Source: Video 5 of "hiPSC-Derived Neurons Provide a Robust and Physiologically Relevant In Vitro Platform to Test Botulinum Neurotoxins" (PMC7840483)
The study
The authors compare neurons derived from human induced pluripotent stem cells as cell models for testing botulinum neurotoxins. One part grows commercial human iPSC-derived motor neurons directly on top of human myotubes (immortalized myoblast line AB1167) in 96-well plates, and records movement of the muscle cells.

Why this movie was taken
It belongs to the drug tests on the co-cultures. The labels read "Contractions recording" and "Tubocurarine condition", first "BASAL" (before the drug), later "6h after addition". Tubocurarine (150 µM) is an antagonist of muscle nicotinic acetylcholine receptors. Cultures were about 15 days old, kept at 37°C and 5% CO2. Greyscale transmitted light (phase contrast per the methods), 10X, no fluorescent marker. Single panel; the two conditions play one after the other, apparently in the same field. Methods give 600 ms between frames and 1 min 30 s per recording; whether the movie keeps every frame is unsure. No clock or scale bar is visible.

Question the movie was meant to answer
How do the cells move before tubocurarine and 6 h after it, and does anything differ between the two?

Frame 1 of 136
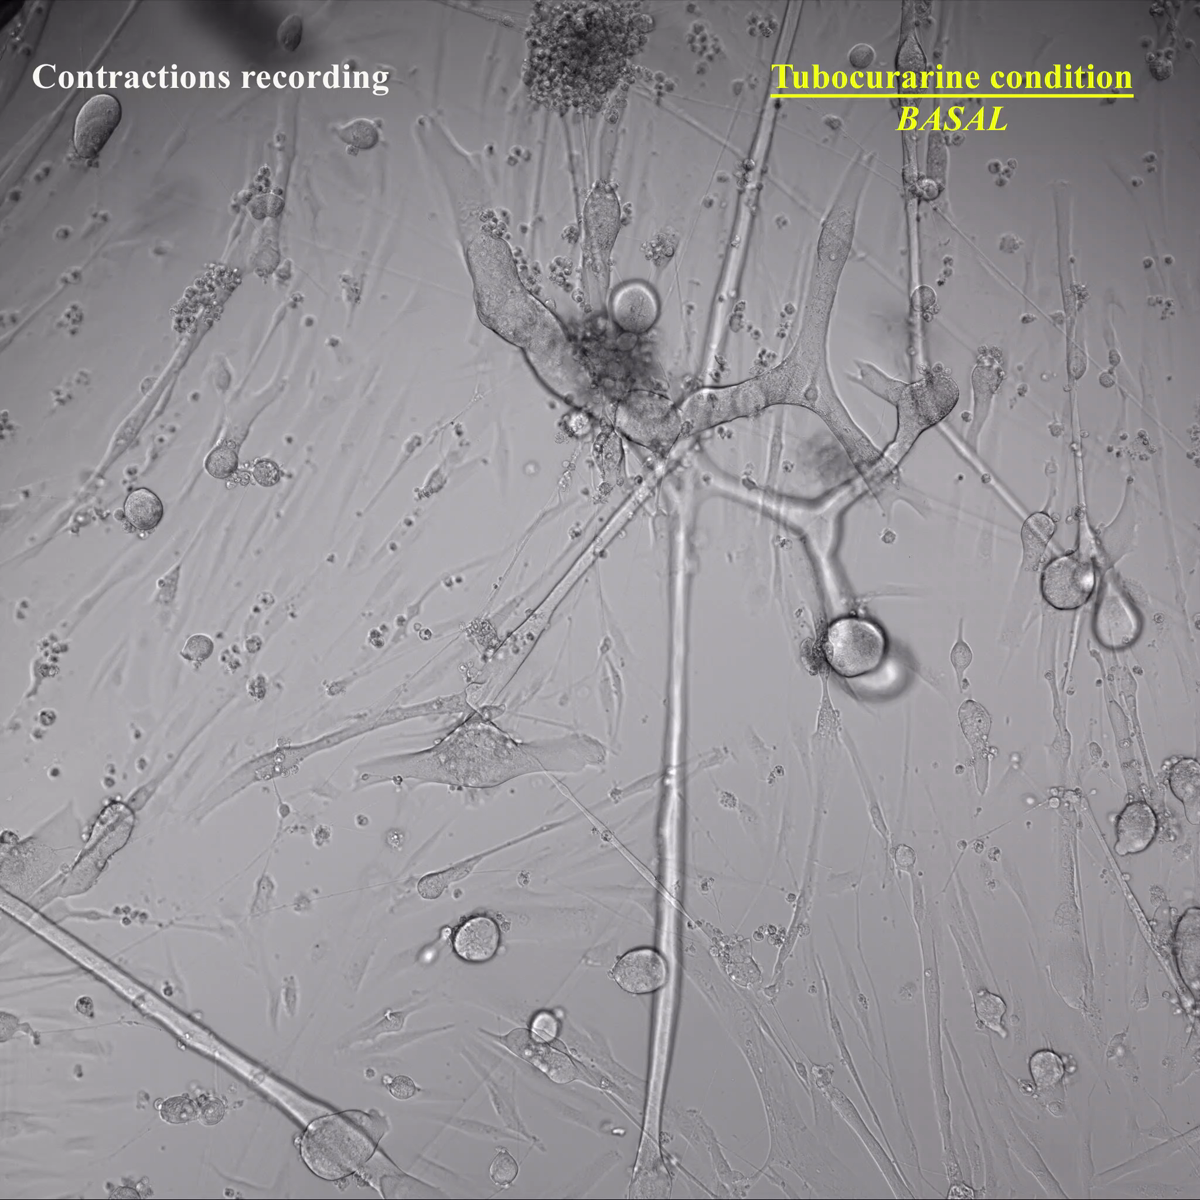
This co-culture is a simplified human neuromuscular system. Myoblasts have fused into long, multinucleated myotubes, and iPSC-derived motor neurons were seeded on top. When a motor neuron fires, it releases acetylcholine, which opens nicotinic receptors on the myotube. The resulting depolarisation releases calcium from internal stores, and the myotube shortens. Tubocurarine competes with acetylcholine at those receptors, so it will test how much of the movement depends on the nerve signal. Twitching that arises within the muscle itself should survive it. Botulinum toxin would silence the same pathway one step earlier, by blocking release.

Before the drug, the muscle is well differentiated but unevenly attached. A thick, branched myotube network meets at a central hub, and long, straight myotubes run from it as if held under tension between anchor points. Several run out of focus, so parts of them probably hang above the substrate, where shortening would displace them easily. Thin, flat cells beneath are probably unfused myoblasts. The small clustered cells and fine threads are probably motor neurons and neurites, though without a marker some could be debris. Swollen, round bodies suggest that some myotubes have retracted, perhaps after pulling loose. One frame cannot show whether anything is contracting.

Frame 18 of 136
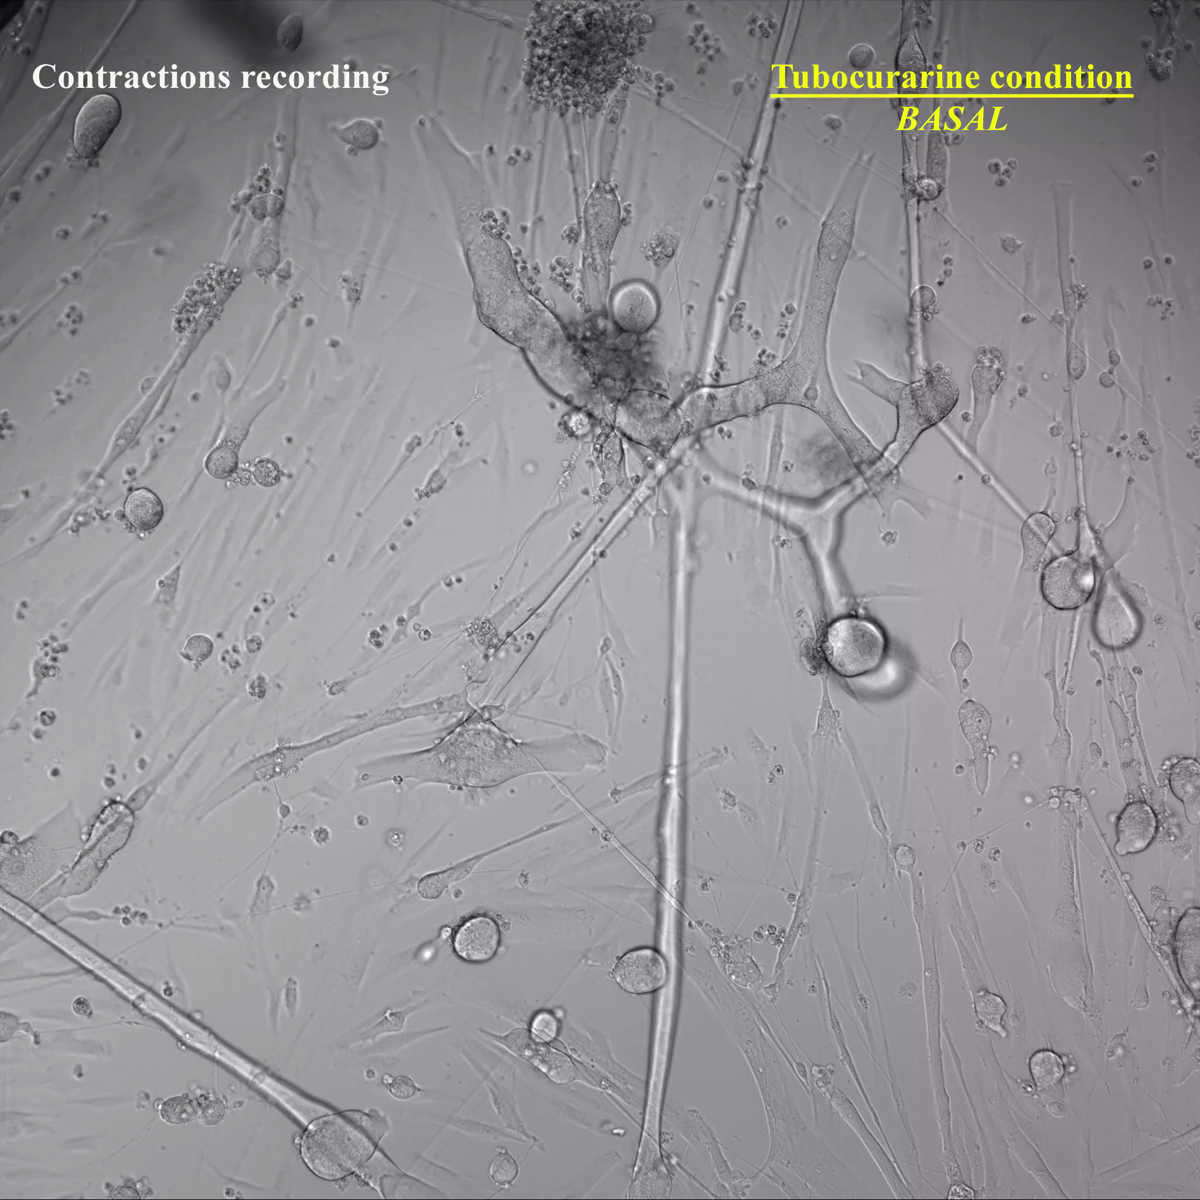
The muscle network contracts again and again before any drug. The myotubes joined at the hub move together: the oblique branch is drawn toward the hub, and the long central myotube swings sideways by roughly an eighth of its own thickness and springs back. Pulls peak at frames 2, 7 and 12, about one every 3 s if every 600 ms frame was kept, and a fourth is building at frame 18. Each of the first three is over within two or three frames, so these are brief twitches from a steady resting position. The far anchor of the central myotube barely moves and the unattached flat cells stay still, so the force is generated within this one mechanically linked group.

The regular rhythm would fit repeated bursts of motor neuron firing, though muscle can also twitch on its own, and the movement alone does not separate the two. In the same kind of co-culture, myotubes grown without neurons did not contract, and blocking sodium channels stopped contraction (PMC8647380), so nerve drive is the likelier cause. This gives tubocurarine a clear movement to suppress.

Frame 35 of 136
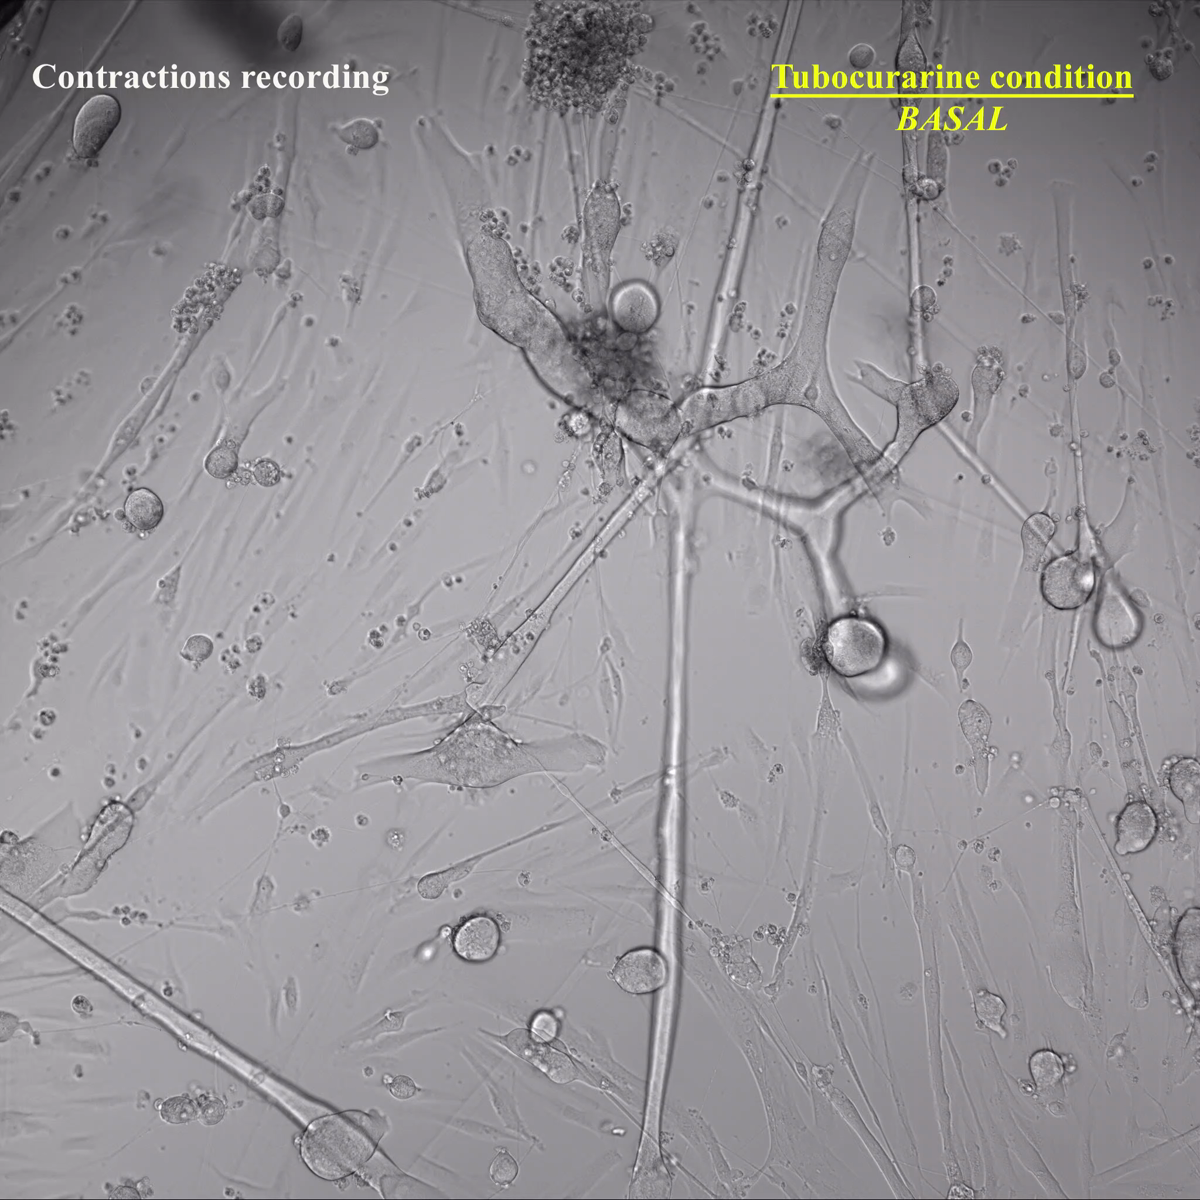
The network contracts twice more, and the second contraction is much slower. The fourth pull peaks at frame 19, and the muscle is back at rest by frame 21. After a short quiet spell the hub, the oblique branch and the central myotube are drawn again from about frame 25, peak at frame 29 and relax by frame 33. At 600 ms this pull stays above half its height for nearly 3 s, against about one frame for the earliest ones, yet it reaches a similar size. The rest before it is longer too, about 6 s from peak to peak.

A longer pull of the same size suggests a longer train of motor neuron firing, or slower calcium handling in the muscle; both are guesses. The separate thick myotube beside the flat cells does not take part. It has no visible link to the hub, so contraction is confined to one linked group and is not a movement of the whole culture. That myotube may lack effective innervation or may contract poorly.

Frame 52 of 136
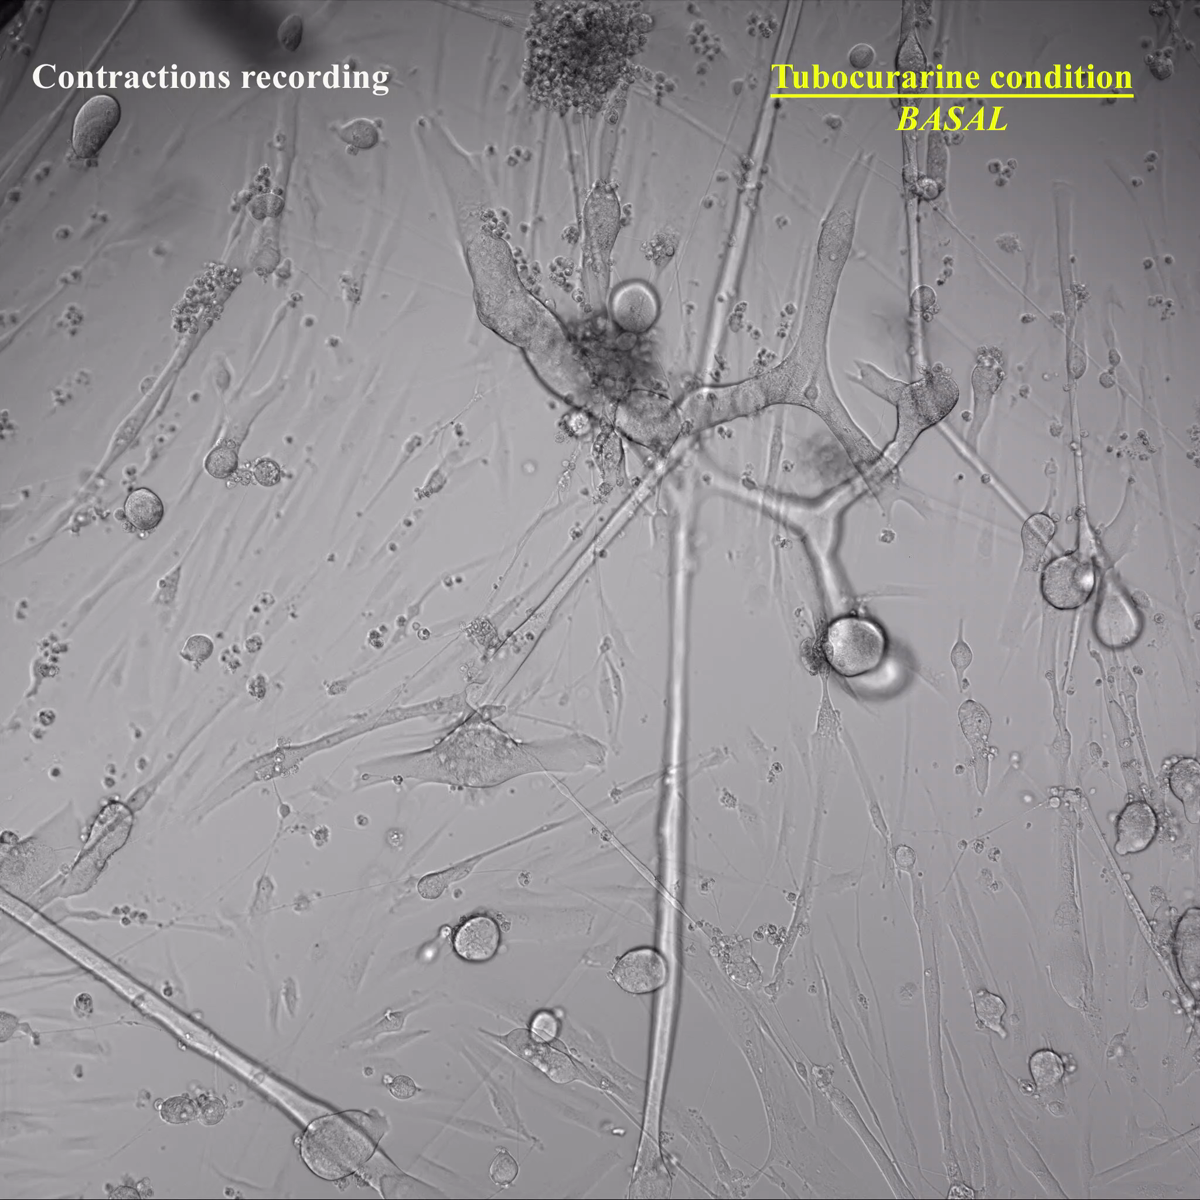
The network rests for several seconds and then makes its slowest contraction so far. The hub and its branches stay near rest until about frame 40, then are drawn in gradually to a peak at frame 49, and at frame 52 they are about half relaxed. At 600 ms the pull builds over about 5 s and comes 12 s after the previous peak, so both the contraction and the pause before it have lengthened. It still reaches about the same size as the brief twitches.

The slow build and faster release look less like a single twitch than like a sustained, summed contraction, probably from prolonged firing or slowly rising calcium. The fine strands crossing the upper part of the central myotube are carried along with it, so they are physically attached, whether neurites or thin muscle processes. The separate thick myotube remains still. The change of rhythm may reflect irregular burst firing, depletion of transmitter or muscle fatigue, and nothing here distinguishes these.

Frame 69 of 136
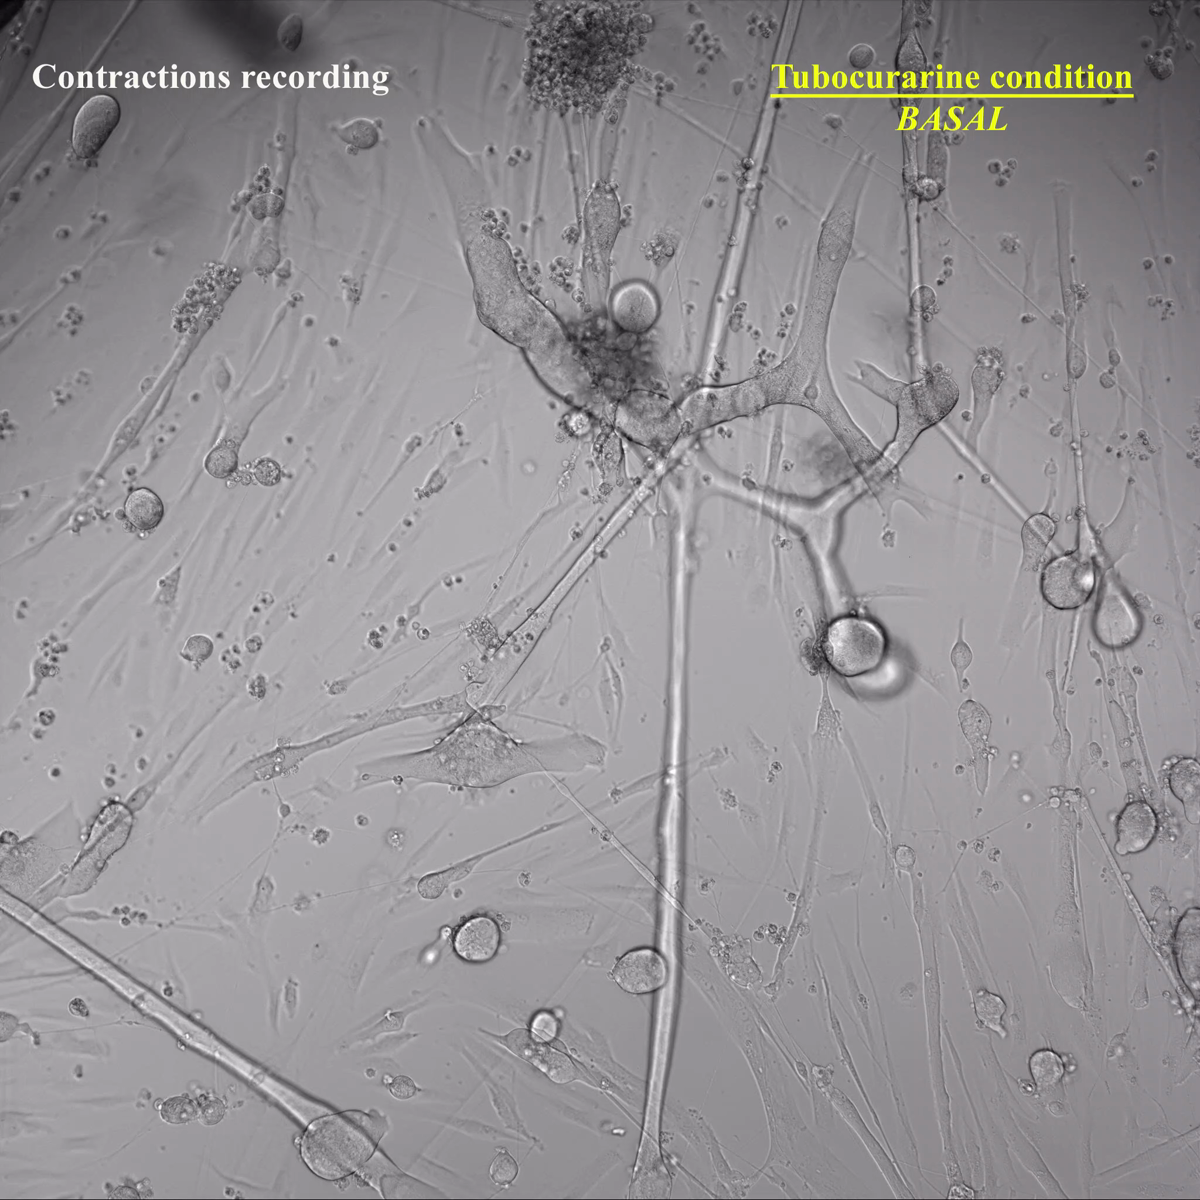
The slow contraction finishes relaxing by frame 53, and almost at once the network twitches again: the hub, oblique branch and central myotube are pulled abruptly between frames 54 and 55, then ease back by about frame 58. The muscle can therefore still contract fast, so the earlier slowing was not a fixed loss of contractile speed. It then stays quiet to the end of the baseline, about 6 to 7 s at 600 ms.

The broad flat cell at the far end of the oblique branch is tugged toward the hub with the twitch, so the branch passes force to the cells it is anchored on. No myotube settles at a new length and no anchor gives way. The baseline thus holds seven contractions, with peaks 3 to 12 s apart. Two full 90 s recordings at 600 ms would need about 300 frames, so this 136-frame movie is trimmed or thinned, and the intervals are minimum estimates if it was thinned. Stillness after tubocurarine would mean something only if it outlasts these pauses.

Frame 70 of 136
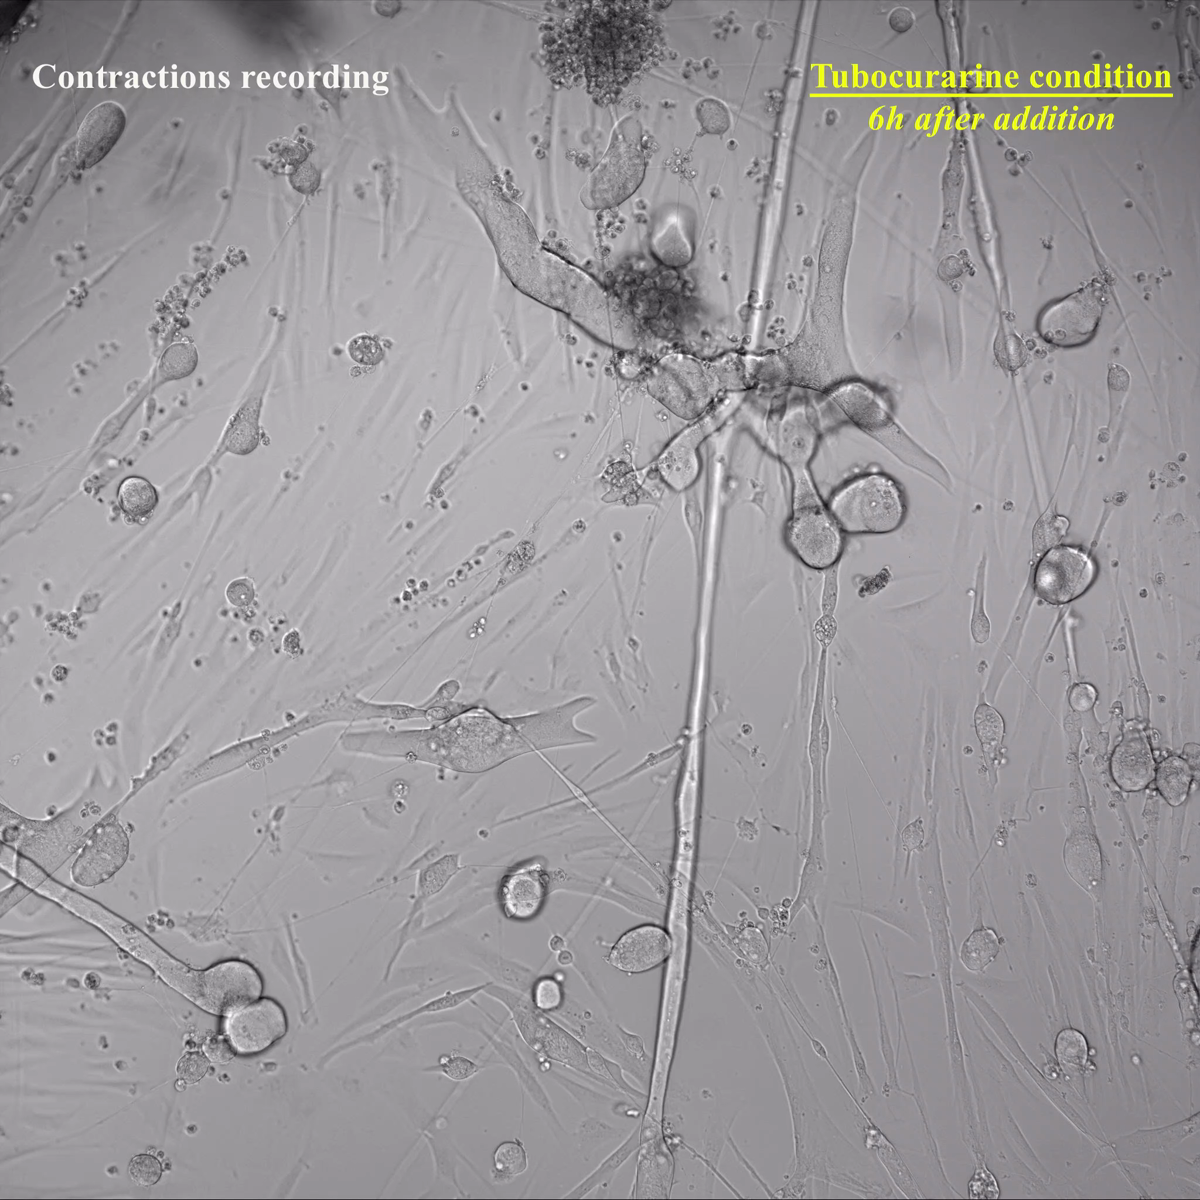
The myotubes have remodelled during the six unfilmed hours between the two recordings: several have lost an anchor and retracted. The same hub is recognisable, but its oblique branch is now a short stump with a swollen end, and the forked branch has drawn in toward the hub as rounded lobes, losing its bridge to the neighbouring myotube. The separate thick myotube beside the flat cells has also shortened and ends in bulbs. This supports the earlier guess that swollen bodies are retracted myotube ends, and shows that anchors that withstood seven contractions failed over hours.

The long central myotube still spans the field, straight and probably under tension, so the loss is selective rather than wholesale collapse. Receptor block should reduce nerve-driven pulling, so it does not readily explain detachment. Continued contraction before block took hold, standing tension, weak adhesion, handling or toxicity are all possible. An untreated co-culture filmed in the same study also had rounded-up cells and a rearranged network after six hours, so the drug need not be the cause. Whether the muscle now contracts cannot be told from one frame.

